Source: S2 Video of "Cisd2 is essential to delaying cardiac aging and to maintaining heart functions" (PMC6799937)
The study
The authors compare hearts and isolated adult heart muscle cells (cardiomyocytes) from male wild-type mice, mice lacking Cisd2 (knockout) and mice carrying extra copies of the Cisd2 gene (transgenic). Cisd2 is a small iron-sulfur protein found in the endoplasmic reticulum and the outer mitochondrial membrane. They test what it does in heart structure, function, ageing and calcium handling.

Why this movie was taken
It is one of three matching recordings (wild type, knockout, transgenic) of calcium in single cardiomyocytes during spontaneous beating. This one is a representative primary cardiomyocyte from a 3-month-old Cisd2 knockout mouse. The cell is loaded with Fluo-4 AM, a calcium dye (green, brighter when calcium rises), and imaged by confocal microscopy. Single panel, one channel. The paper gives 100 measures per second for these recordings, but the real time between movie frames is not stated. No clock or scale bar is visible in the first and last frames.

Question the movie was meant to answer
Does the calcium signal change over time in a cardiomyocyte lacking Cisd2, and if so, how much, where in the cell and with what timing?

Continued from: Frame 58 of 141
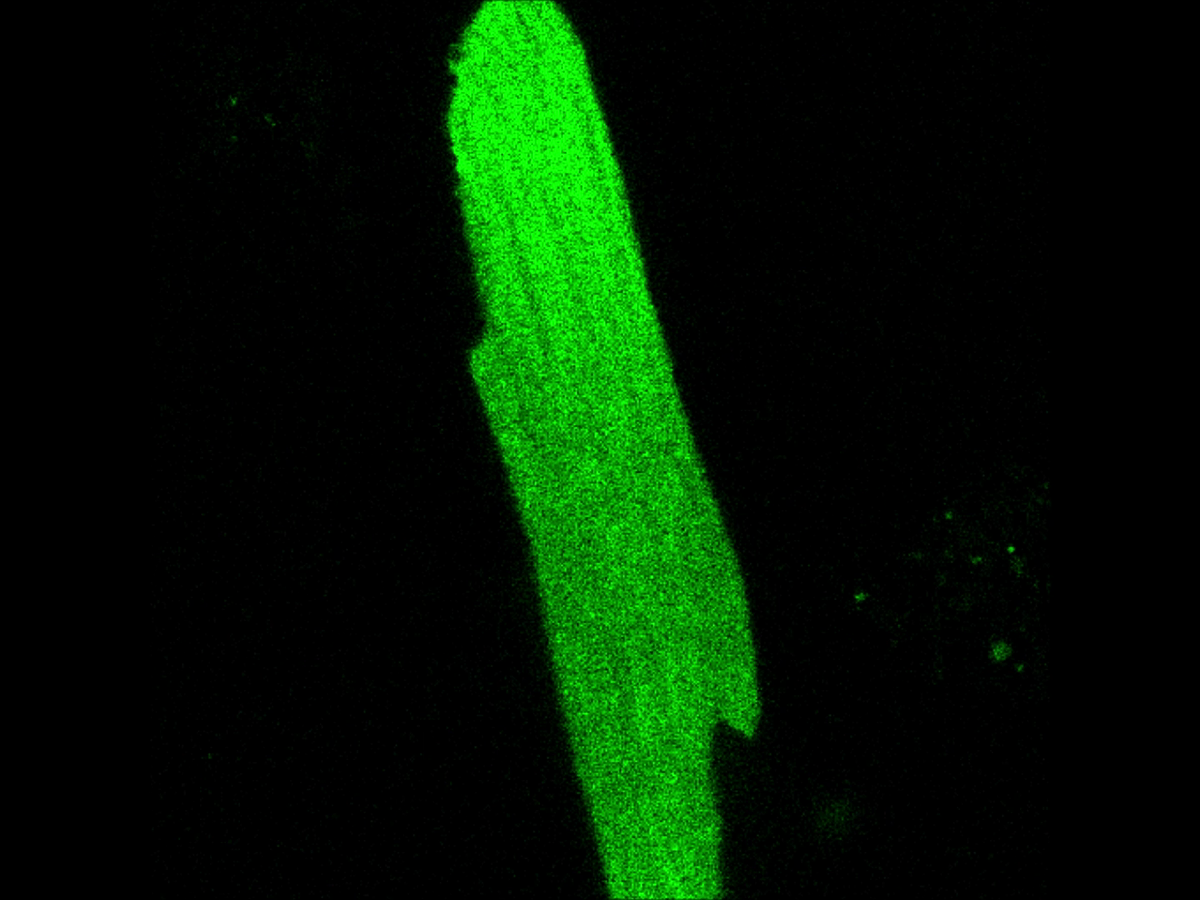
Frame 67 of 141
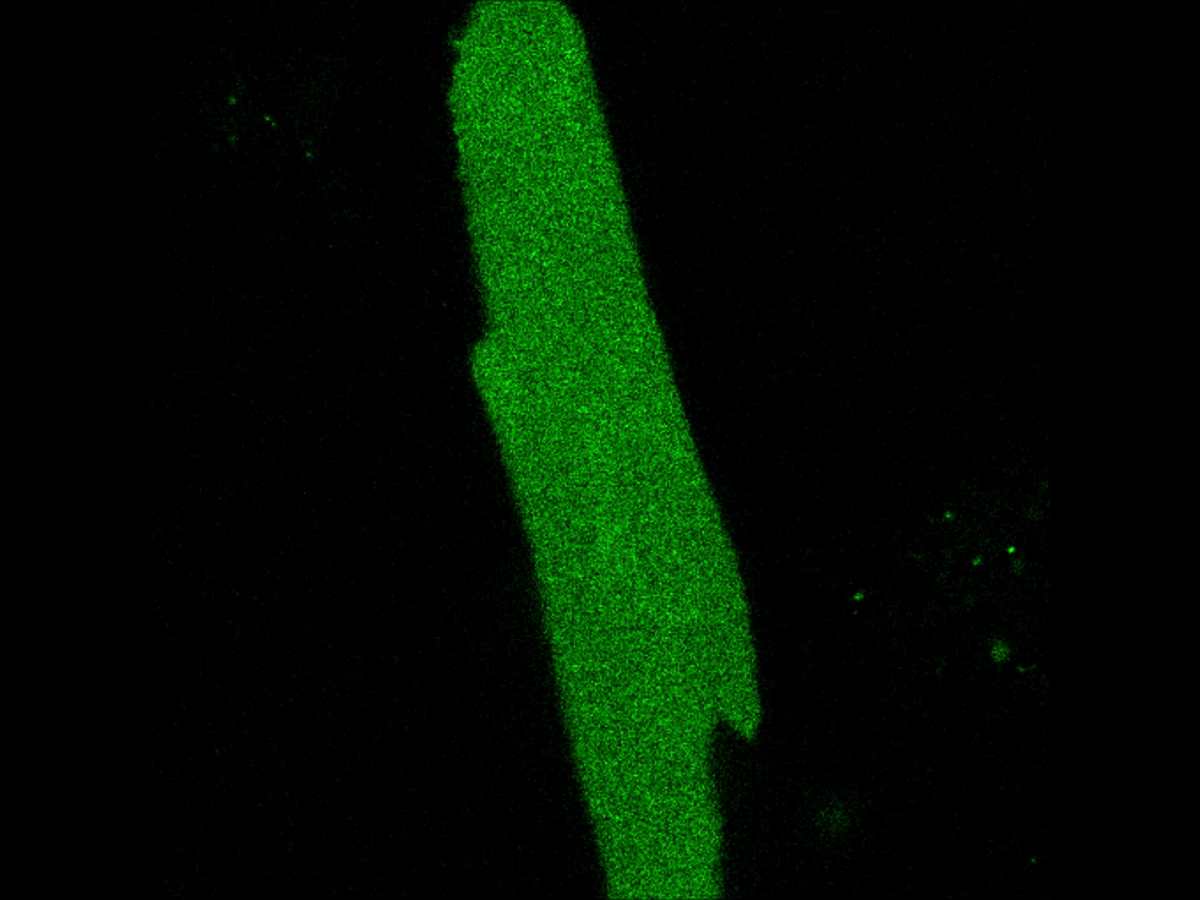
The knockout cell does not clear its third release smoothly; calcium rises again before it returns to rest. The near-saturated upper cell dims while Fluo-4 rises again in the middle and lower cell, which had already been recovering. The next distinct scan shows the reverse, with a brighter upper cell, a fading lower cell and small bright patches remaining.

The lower rise requires renewed release or entry, because slow removal alone could not brighten that region. Ryanodine receptors probably reopened, either in a returning wave or in a weaker cell-wide release. If the scan runs downward, such a release starting mid-scan and decaying through the next could mimic calcium shifting between the ends.

Fluo-4 then falls to a nearly even, low level as SERCA and the exchanger presumably regain control, and the upper end relengthens. Secondary release has now visibly followed the first and third events but not the second, suggesting intermittent instability. One knockout cell cannot tie this to Cisd2 loss.

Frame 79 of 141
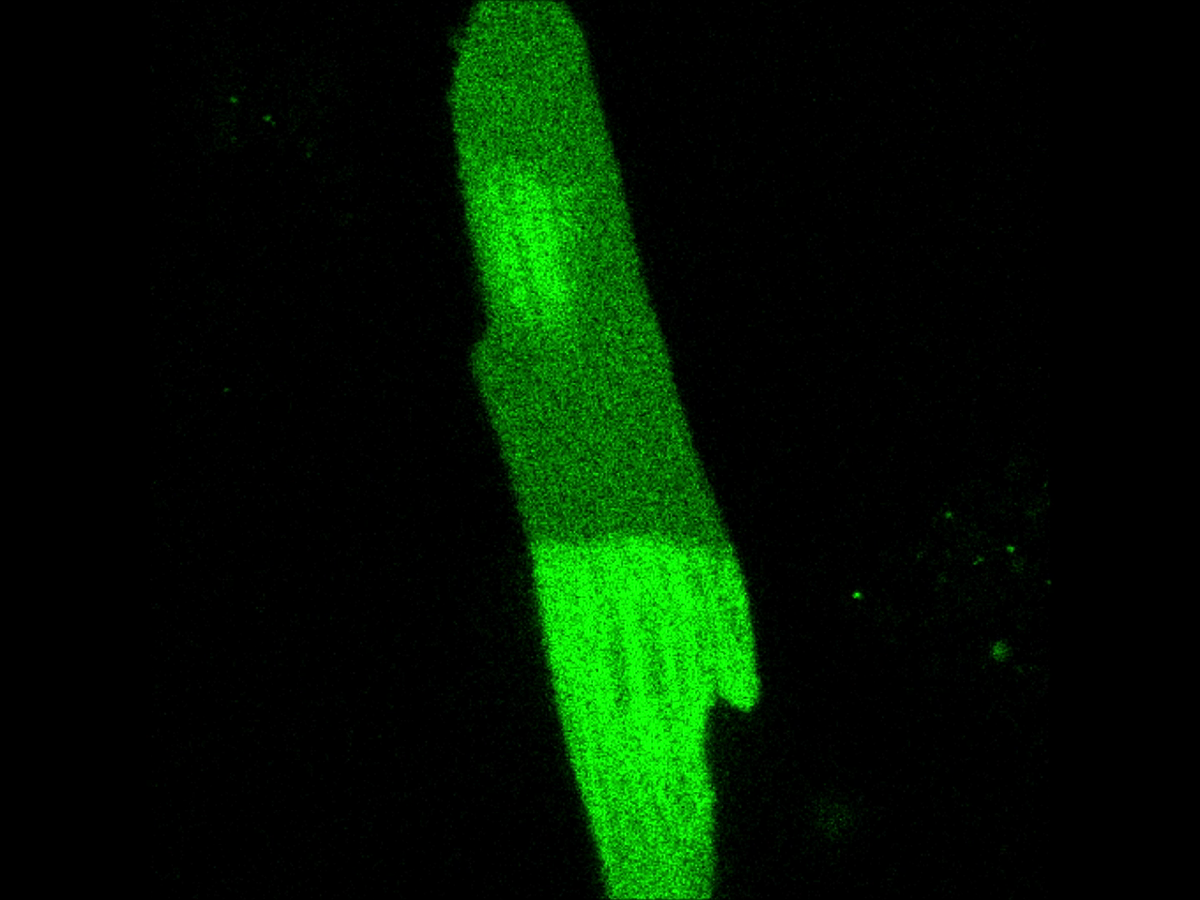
The knockout cell finishes recovering and fires a fourth large calcium release, again preceded by local activity. Fluo-4 first stays low and even, apart from a weak rise above the lower shoulder that fades without spreading. A much stronger patch then appears along one side of the upper cell, too large for a single spark; many neighbouring ryanodine receptor clusters probably opened there. The stretch below the patch stays dimmer than after the third event, suggesting that calcium removal had continued.

Fluo-4 then jumps across the lower cell at a nearly straight edge, as in the first two beats, which fits near-synchronous release caught mid-scan. The dim gap argues against a continuous wave linking patch and jump. Inward sodium-calcium exchange current from the patch could have triggered an action potential, but an unrelated one is equally possible.

The lower shoulder moves toward the cell centre as the myofilaments shorten. Early local release now recurs across events, but a Cisd2 effect still needs the wild-type comparison.

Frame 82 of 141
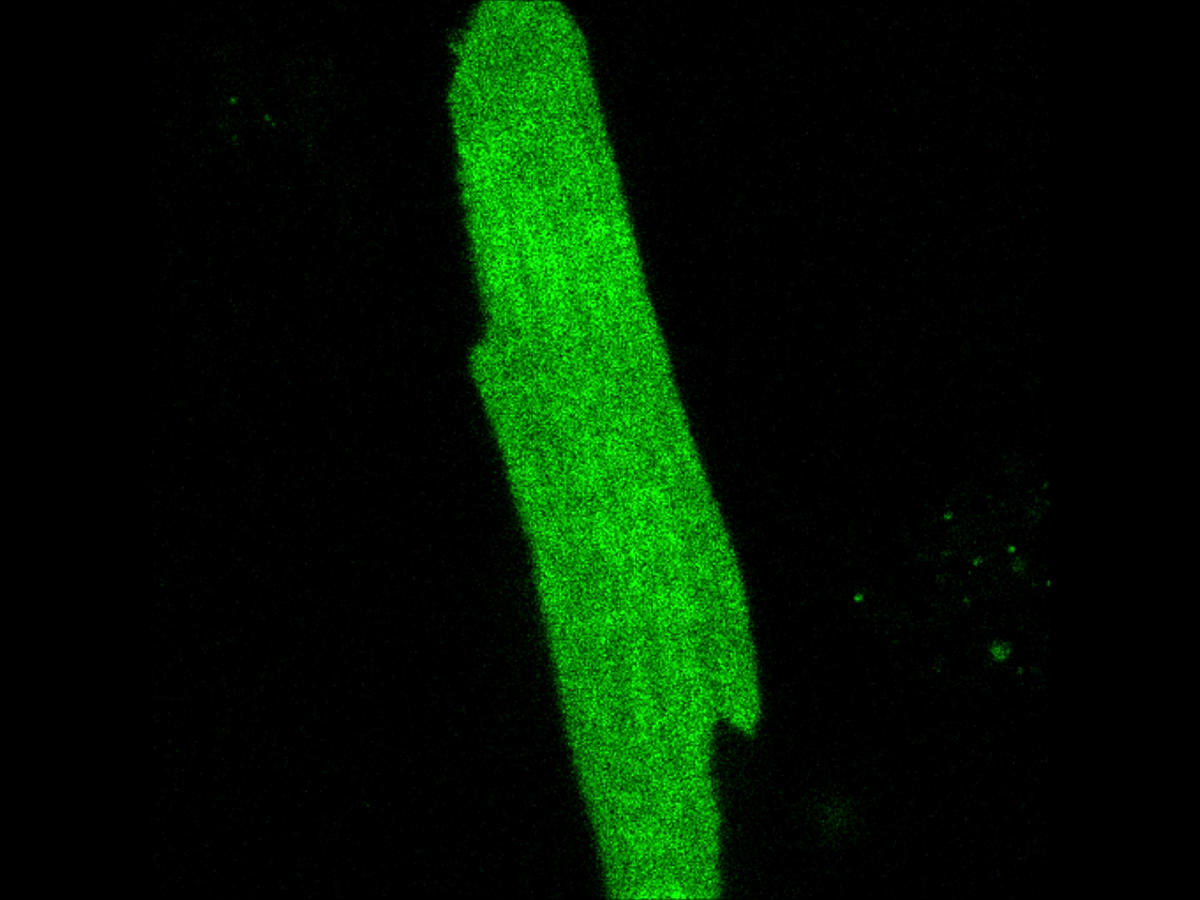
The knockout cell starts to recover from its fourth release, but recovery stalls well above rest. Fluo-4 in the lower cell has dropped from about 2.1 to 1.5 times its resting level, as SERCA and the sodium-calcium exchanger presumably remove calcium, and the lower shoulder has moved back away from the cell centre, so the myofilaments there have largely relengthened. The stretch that was dim before the jump is now brighter, which fits the upper cell having joined the same release after its part of the scan had been read.

Clearance is not even. The broad zone around the earlier one-sided patch has a raised signal across the cell's width, about 1.7 times rest, while the tip is dimmer. Below it, Fluo-4 stays near 1.5 times rest all the way down instead of fading along the scan. After the second beat the lower cell was only about 10-20% above rest by this stage. Scan timing alone therefore explains this poorly. Calcium may be clearing more slowly after this beat, but continuing or renewed opening of ryanodine receptors along the cell is more likely, because the zone near the earlier patch is brighter than the tip read before it. A slight brightening at the lowest visible edge could be new release, but is too small to call. Nothing here isolates a Cisd2 effect.

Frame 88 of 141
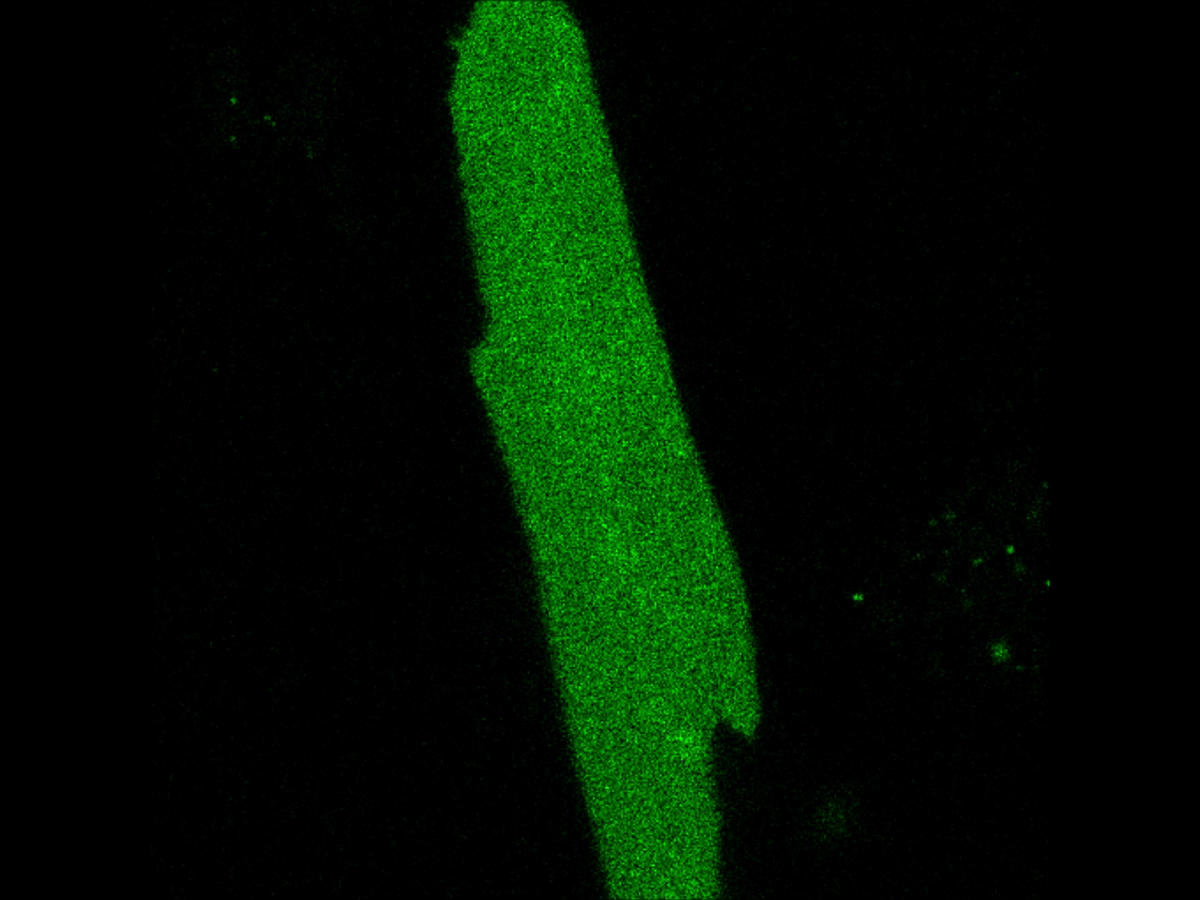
The knockout cell fires again before clearing its fourth release, then returns close to rest. The upper cell, including the tip that had been dimming, brightens to near-saturation, which needs new release, presumably through ryanodine receptors, rather than slow removal. The lower cell meanwhile becomes dimmer. If the scan runs downward, a cell-wide release beginning as the previous scan ended would leave this gradient; the slight brightening I left undecided at the lowest edge was probably its onset. A wave confined to the upper cell remains possible.

Fluo-4 then falls to a low, nearly even level as SERCA and the sodium-calcium exchanger presumably take over, and the upper end relengthens slightly. A small patch now glows beside the lower shoulder, close to where a local rise failed to spread before the third release. This recurrence suggests an easily triggered group of ryanodine receptors. Renewed release has now followed three of four events, strengthening the case for unstable release in this cell, though not its link to Cisd2.

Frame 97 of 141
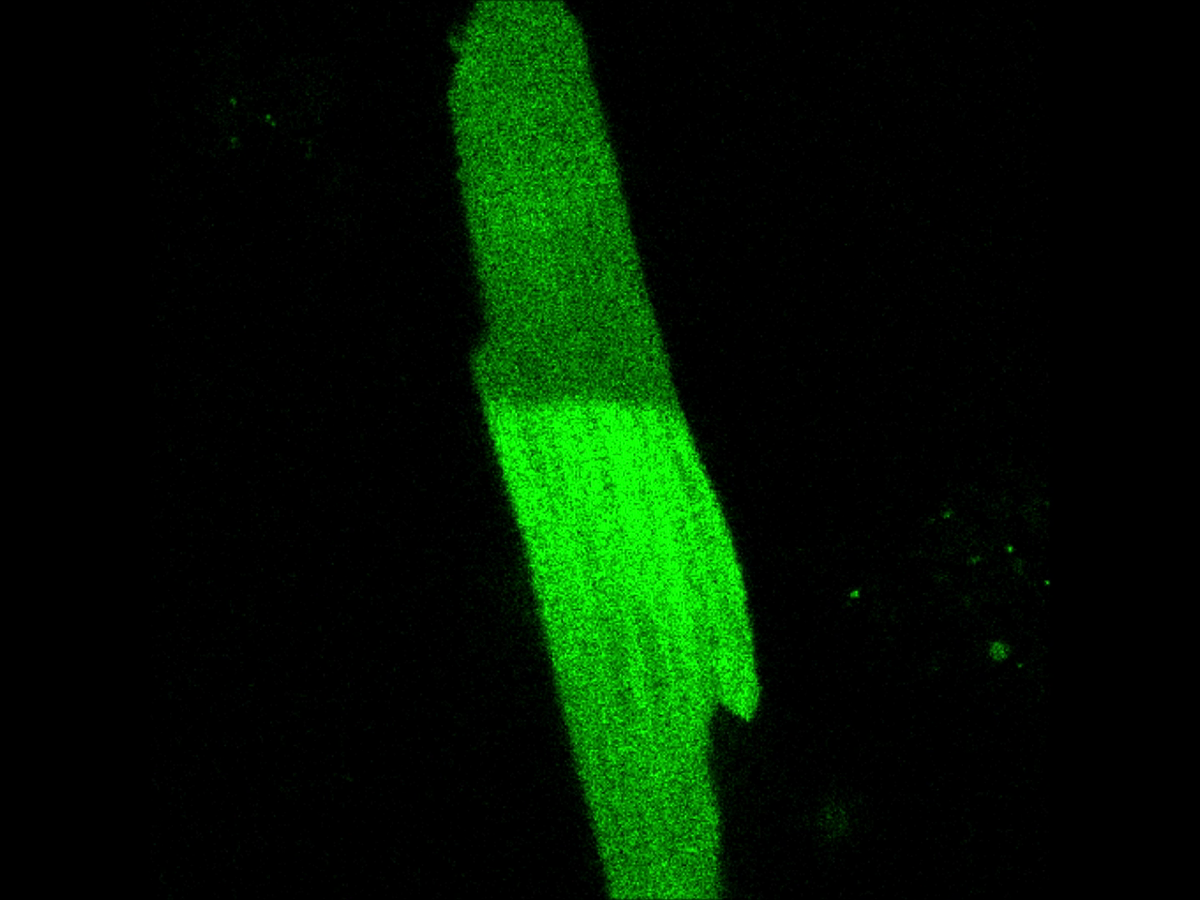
The knockout cell completes its recovery and fires another large release. The patch beside the lower shoulder first disappears without spreading, so that group of ryanodine receptors again failed to recruit the rest of the cell. Fluo-4 then stays low and even, and the stretch just before the new jump is dimmer still, so SERCA and the sodium-calcium exchanger probably kept lowering calcium throughout the pause.

A weak rise crosses the upper cell, near the site active before the fourth release, but the dim stretch below separates it from the jump. With the straight scan-aligned edge, this again favours near-synchronous, probably action-potential-driven release over a continuous wave. Fluo-4 fades toward the lower end, probably as the transient decays during the scan, and the lower shoulder moves toward the cell centre as the myofilaments shorten.

Darker lengthwise streaks probably follow myofibrils and the mitochondrial rows between them. They do not show mitochondrial calcium, so they cannot reveal a Cisd2 effect there.

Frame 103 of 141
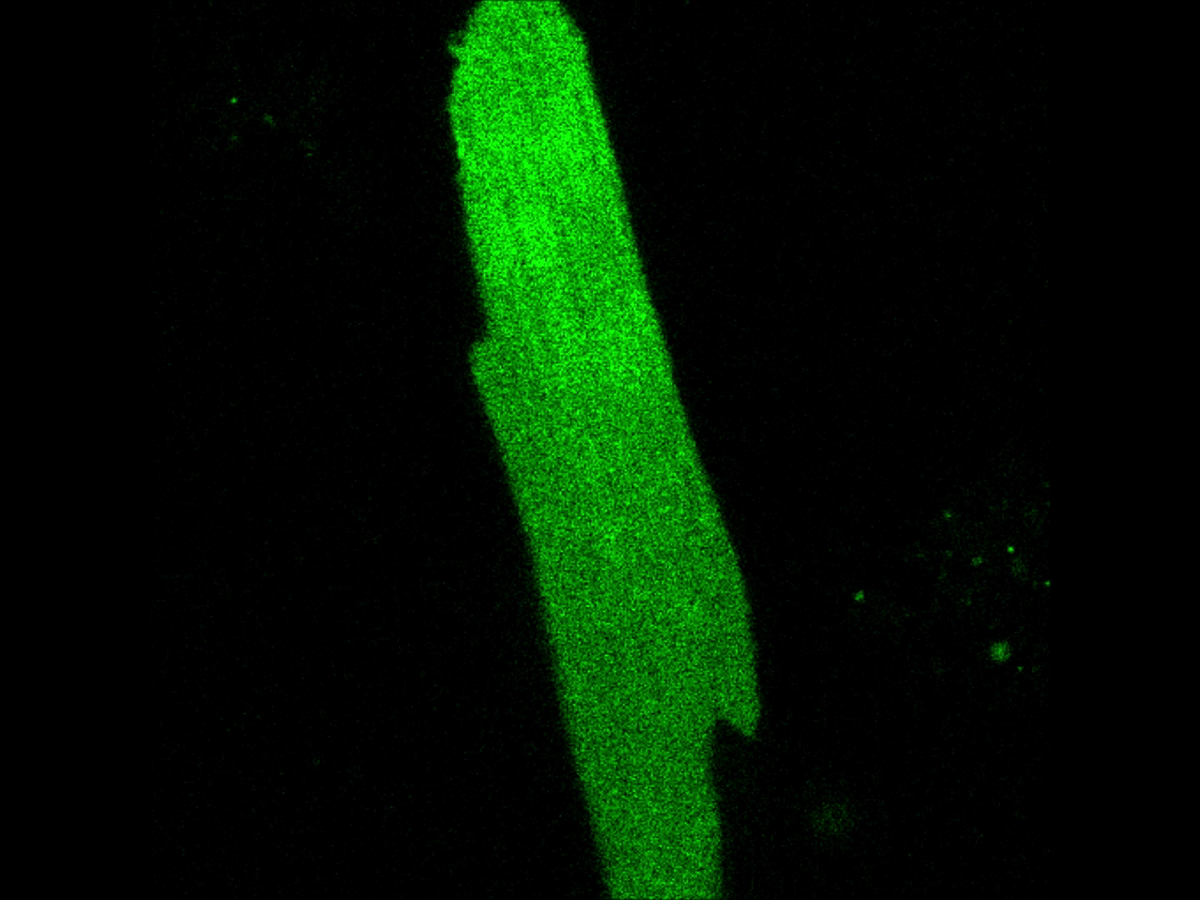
The knockout cell releases calcium again before clearing its fifth large release. Fluo-4 falls in the upper part of the previously bright zone, but the lowest end becomes brighter than just after the initial jump. Slow removal cannot raise calcium there, so ryanodine receptors probably reopened. Small patches also appear in the upper cell. The brighter lower region has a blurred, irregular upper limit rather than a straight scan-aligned edge, which fits staggered store release or a wave better than another synchronous, action-potential-driven release.

The upper cell then brightens while the lower cell dims as SERCA and the sodium-calcium exchanger presumably regain control there. Release may have spread upward, or one scan may have caught its onset below and the next its decline from above. The lower shoulder has moved back away from the cell centre, so the myofilaments there have relengthened. Secondary release now follows four of five events, strengthening the evidence for instability in this cell but not its cause.

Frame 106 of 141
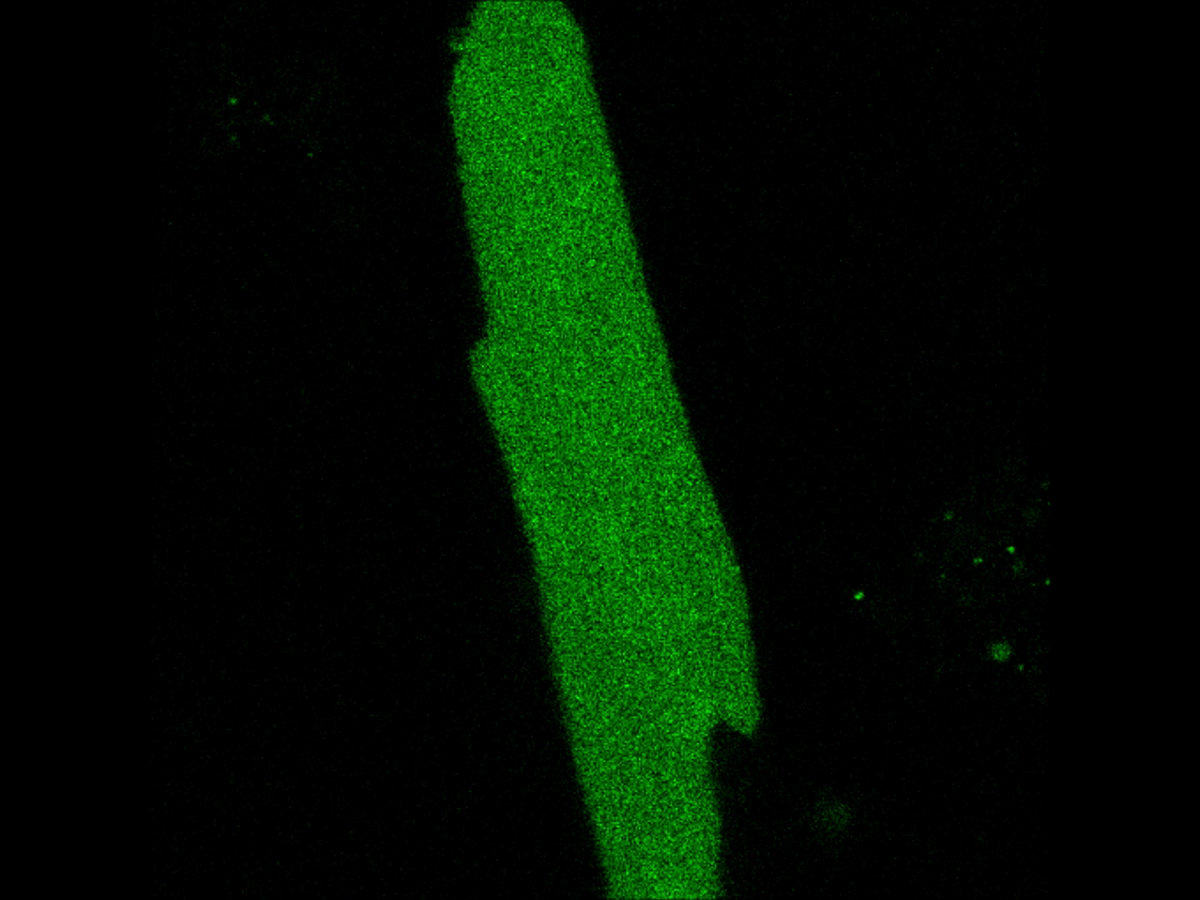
The knockout cell ends its secondary release and returns close to rest. Fluo-4 falls steeply in the upper cell, where the bright zone and its uneven patches vanish. The lower cell, already much further recovered, barely changes, so calcium is again nearly even along the cell. Release has therefore stopped or fallen below removal, probably because ryanodine receptors closed as the local store ran down, while SERCA and the sodium-calcium exchanger cleared the remainder. Diffusion along the cell could help even out the signal, but with no matching rise below, it is unlikely to explain most of the fall.

The upper end extends very slightly, consistent with the last of the relengthening. The cell can thus still clear a second release on top of a beat, so the instability here lies more visibly in repeated release than in failed recovery. Slower clearance is not excluded: the bright scan was repeated before this drop, leaving no usable decay rate and no test of Cisd2 loss.

